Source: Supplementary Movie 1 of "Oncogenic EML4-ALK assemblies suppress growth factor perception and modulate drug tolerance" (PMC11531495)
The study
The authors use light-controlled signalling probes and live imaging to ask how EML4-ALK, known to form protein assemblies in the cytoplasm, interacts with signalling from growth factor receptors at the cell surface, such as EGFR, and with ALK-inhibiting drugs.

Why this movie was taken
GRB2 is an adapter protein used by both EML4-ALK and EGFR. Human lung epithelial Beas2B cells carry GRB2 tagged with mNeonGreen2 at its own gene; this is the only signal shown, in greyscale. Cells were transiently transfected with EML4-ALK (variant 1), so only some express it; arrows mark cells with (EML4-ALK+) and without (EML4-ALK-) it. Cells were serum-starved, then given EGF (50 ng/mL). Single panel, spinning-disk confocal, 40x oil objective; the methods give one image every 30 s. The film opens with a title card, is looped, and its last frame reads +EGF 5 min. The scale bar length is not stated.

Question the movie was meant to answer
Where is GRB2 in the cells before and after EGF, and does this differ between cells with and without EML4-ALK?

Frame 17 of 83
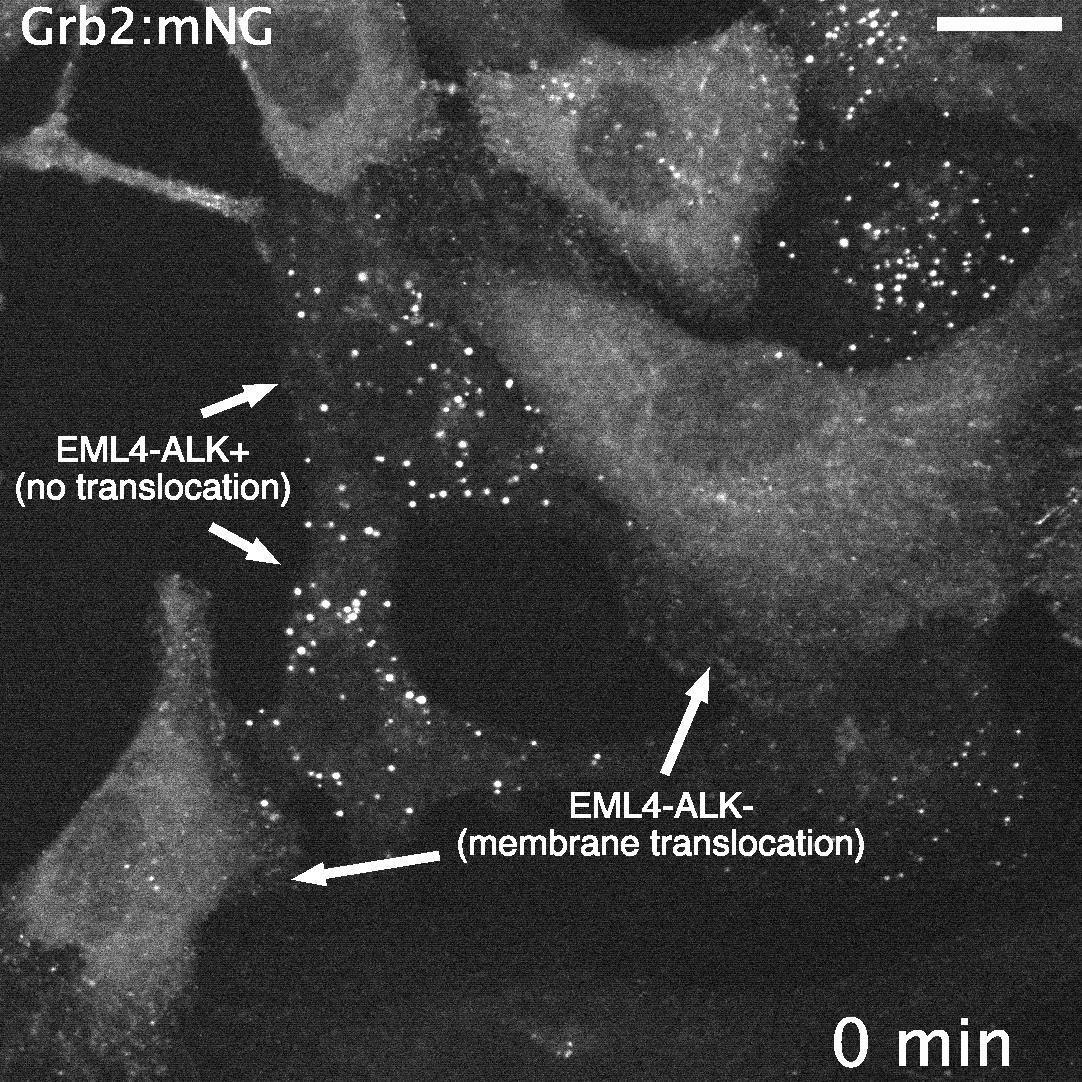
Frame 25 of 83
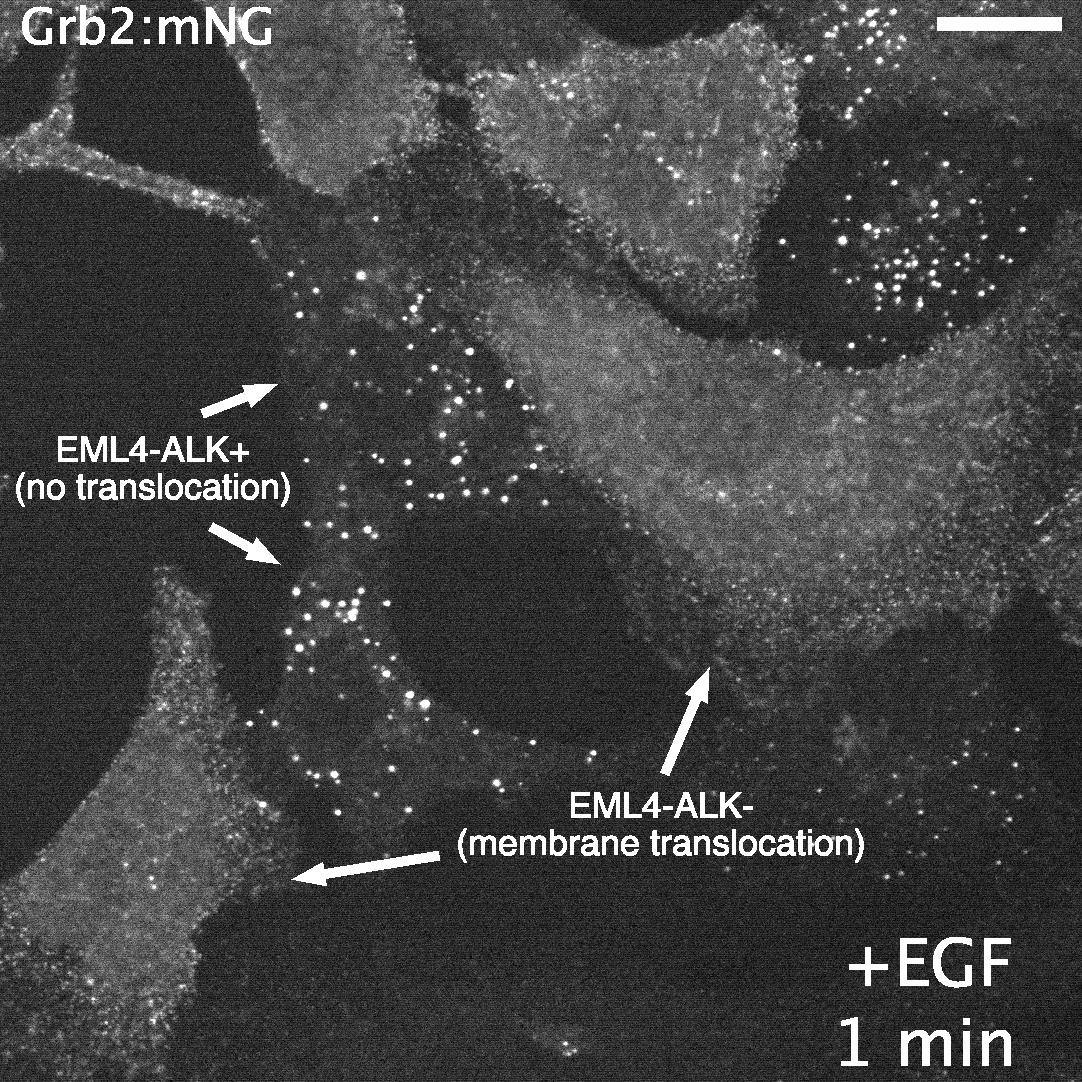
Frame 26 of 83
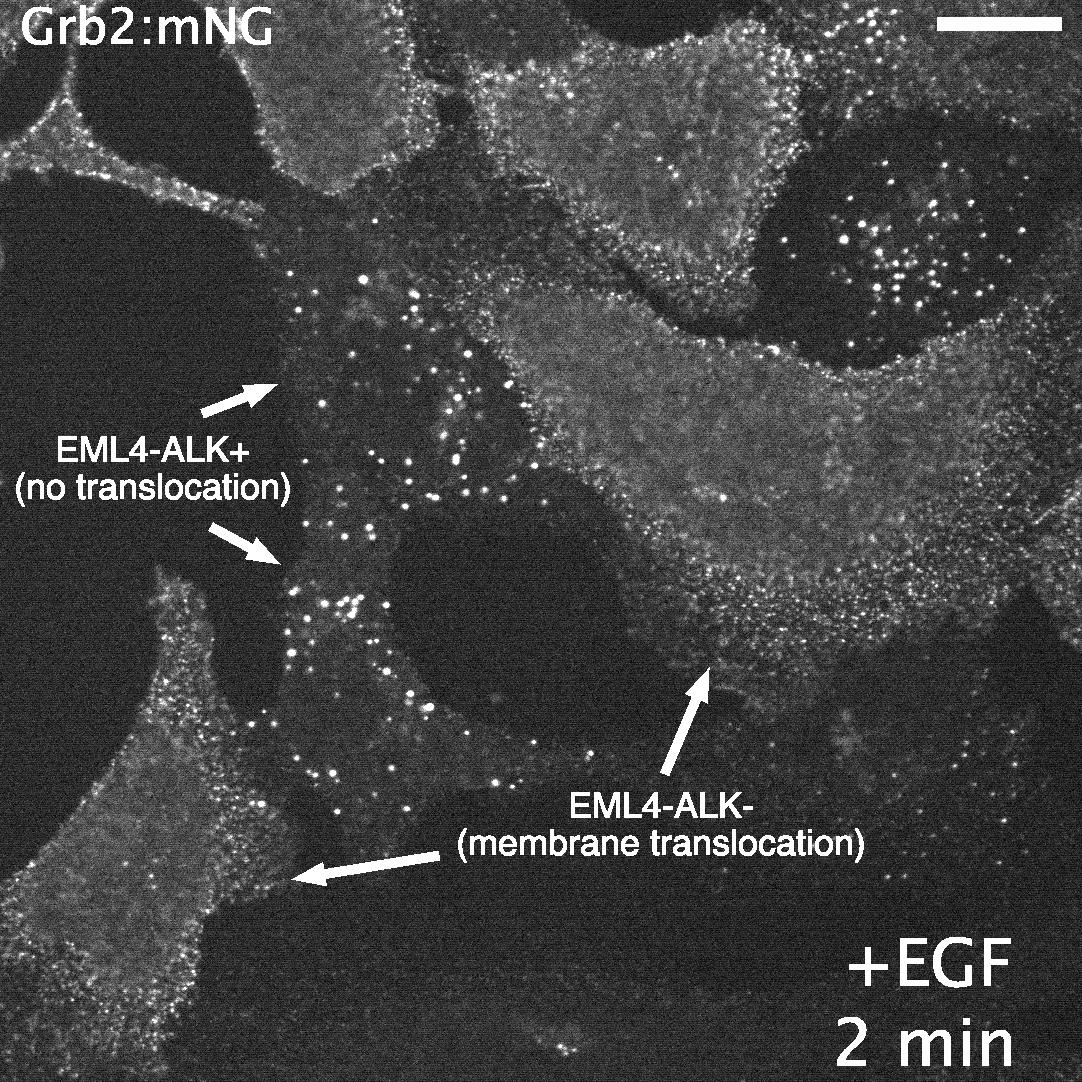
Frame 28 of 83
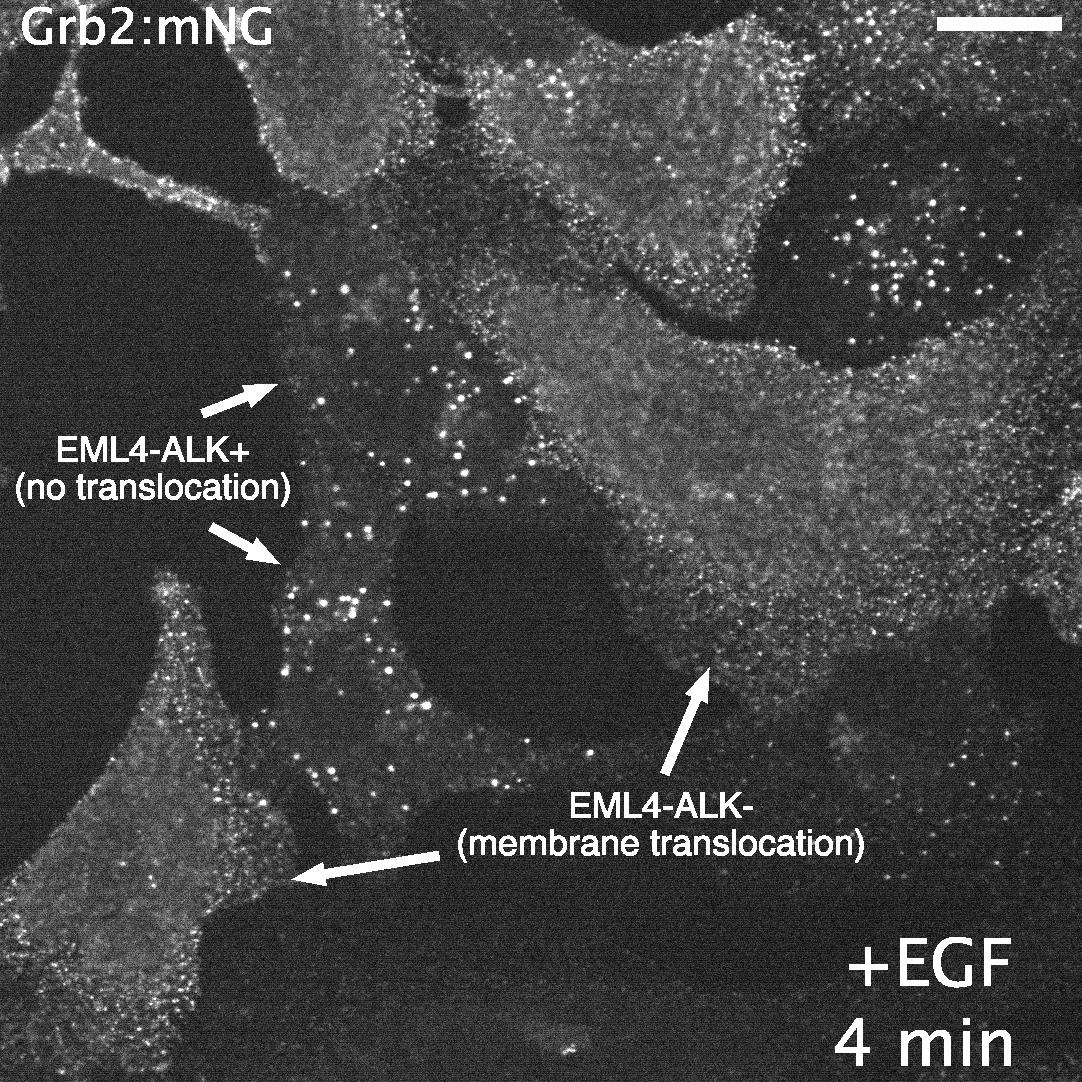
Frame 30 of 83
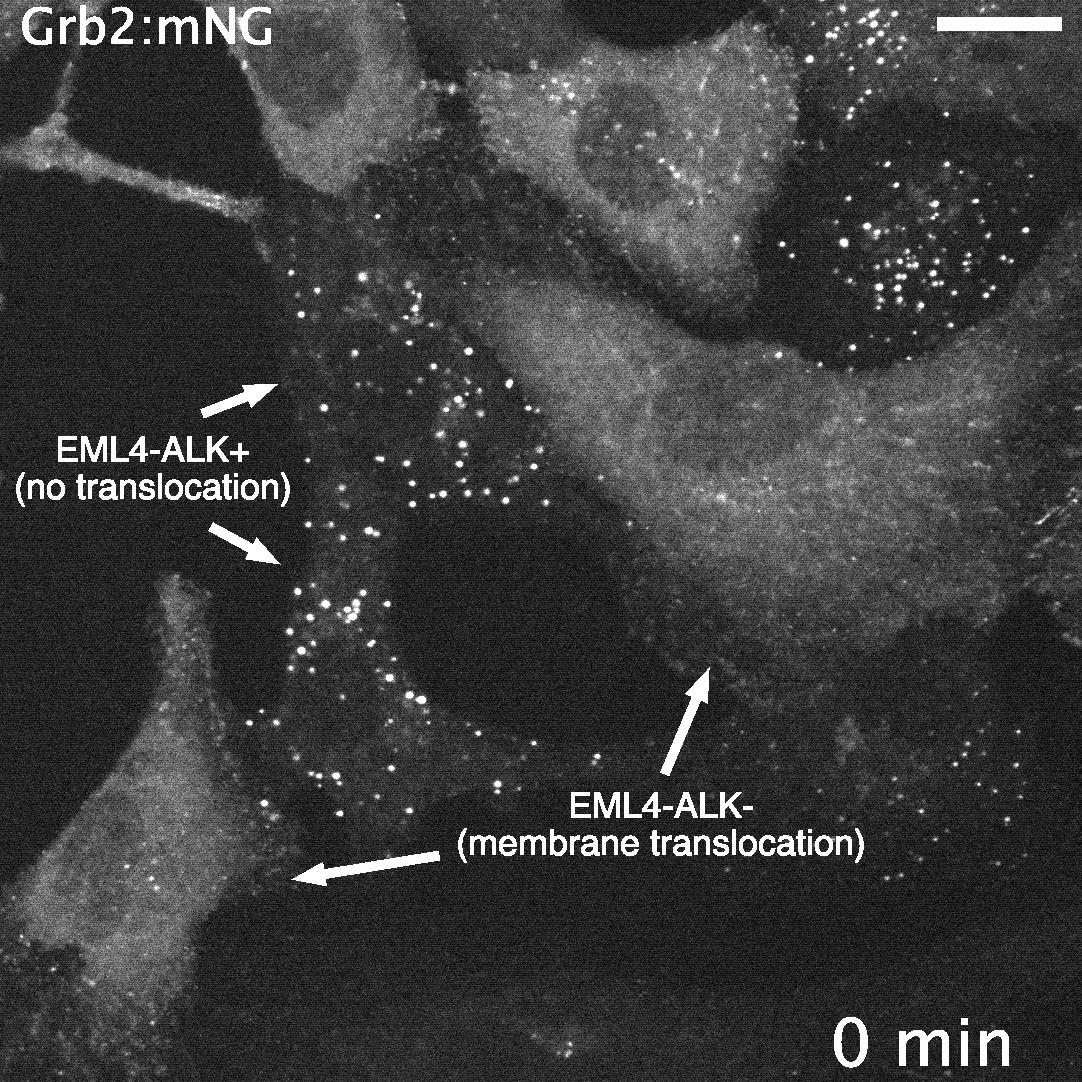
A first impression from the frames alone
An area with GRB2 assemblies and free GRB2 seems to dock GRB2 late instead of not at all. Seen: large puncta lie over some diffuse GRB2 at 0 min; fine spots are nearly absent at 1 min, begin at 2 min and are numerous from 3 min, later than in the diffuse neighbours. Inference: if this is one cell, GRB2 capture by the fusion would be a graded buffer that delays and weakens EGFR coupling, not an all-or-none block. Overlapping cells are a serious alternative.

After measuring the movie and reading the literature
A corner area recruits GRB2 a minute late
In one movie, one corner area out of eight diffuse-GRB2 areas measured (1 of 8) recruited GRB2 to fine surface spots about a minute later than the rest after EGF, though just as strongly in the end, and nothing in the movie shows that the bright GRB2 clumps lying there cause the delay.

The causal claim cannot be tested here: there is no EML4-ALK label, no z-stack and only one area of this type. What can be tested is timing, and the timing holds for 1 of 8 diffuse areas in one movie.

GRB2 carries the signal from EGFR. Cells without EML4-ALK gain fine surface spots soon after EGF, while marked EML4-ALK cells keep GRB2 in large assemblies. The first reader noted a corner where large assemblies lie over diffuse GRB2 and spots come late.

The file has six distinct images. With large puncta masked, the corner reaches 0.08 of its final rise at 1 min; seven other diffuse areas reach 0.25-0.49. The order holds at three filter scales, though the upper-left cell's wide interval overlaps the corner's. At 2 min the corner stands at 0.55 of its later level, the others at 0.80-1.11. Being lowest of eight is a one-in-eight event, so this alone does not set the corner apart as a class.

Several measurements go against a graded EML4-ALK buffer. The final rise is not reduced (5.1, against 2.2-7.3 elsewhere), so 'weakens' is wrong. The puncta-poor part lags most at 2 min (0.38), while a puncta-rich box has caught up (0.89); a larger box gave 0.53, so that split is fragile. GRB2 mixes within a cell, so this does not exclude one buffered cell, but it gives no support. The assemblies lose no more signal than those in non-docking cells. In favour of one cell, the diffuse signal shows no clear boundary and the puncta match those of marked cells in brightness.

Focus is a live rival. In three neighbours the dark nucleus fades to 2 min and returns; a possible nucleus in the corner changes only between 1 and 2 min, just as spots appear. Against it, one other cell lacks that fading and corner puncta do not broaden.

Movie S2 has no EGF; it shows only that puncta and diffuse GRB2 can coexist in an arrowed fusion-positive cell.

The nearest opened paper is the source. It reports <1 min translocation without the fusion and none with it, and plots single cells at 1.5 min only, including low untransfected cells and some fusion cells above zero. Competition graded by dose is known for AKT biosensors, and GRB2 capture by granules for EML4-ALK. What is left as new is one late but full response of unknown cause: worth a labelled 3D experiment, not evidence for a graded buffer.

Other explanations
1. One cell with incomplete GRB2 capture, so delayed docking (about 20%). For: no clear boundary in diffuse signal; both halves are late at 1 min; corner puncta are as bright as in marked cells (DoG median 67 v 66-83); the paper supports adapter competition. Against: final rise not reduced, so 'weakens' fails; the puncta-rich box catches up by 2 min while the puncta-poor part lags, although free GRB2 mixes within a cell; no excess puncta loss; no fusion label; n=1.
2. Focal-plane change or uneven height (about 25%). For: nuclei of three neighbours fade to 2 min then return (nucleus/cytoplasm 0.59-0.98-0.70; 0.65-0.93-0.67; 0.87-1.19-0.85), while a possible nucleus in the corner is still dark at 1 min (0.43, 0.38) and changes only at 2 min (0.56), when spots appear. Authors note plane variation between acquisitions. Against: the upper-left cell does not show that fading (0.73, 0.66, 0.61, 0.69, 0.71, 0.72); corner puncta do not broaden at 1 min (5.7 to 5.5 px); the oval may not be a nucleus.
3. Late EGF arrival or fewer receptors there (about 5%). No gradient elsewhere; local shielding not excluded.
4. Noise, loop or display effect: rejected for the timing. It holds at three filter scales; the background jump from 34 to 43 at 1 min is common to the field.

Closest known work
PMC11531495 (source; opened, long section and search passages; nearest): same cells and assay, sequestration blocks translocation, with single-cell spread at 1.5 min. Left over: a late onset with full final response, in 1 area.
PMC8127962 (opened at search passages): EML4-ALK granules recruit endogenous GRB2, SOS1 and GAB1 in tagged Beas2B cells; low, heterogeneous GRB2 FRAP recovery. No EGF docking kinetics in the passages read.
PMC11812570 (opened at search passages): overexpressed PIP3 biosensor blocks EGF-driven AKT1-NG2 recruitment, and low expression does not. Same kind of dose-dependent competition; there the lipid is limiting.
PMC8647013 (abstract only): EML4-ALK V1/V3 foci contain MAPK-pathway components; no EGF docking mentioned.

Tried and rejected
- Loops as replication: rejected.
- Dimness alone: rejected as a full account, equally dim tiles reach 0.48 at 1 min; but two puncta-free areas, upper-left and dim top, are also rather slow (0.25).
- Field-wide EGF gradient: no trend.
- Diffuse step for a second cell: inconclusive, and the dimmer left fringe is contaminated by its bright neighbour.
- Puncta feeding the membrane: no excess loss.
- Weakened final response: rejected.
- Delay concentrated at the puncta: not supported; the split depends on the box.
- Single filter choice: three scales agree.
- Unmasked spot counts: noisy, replaced.

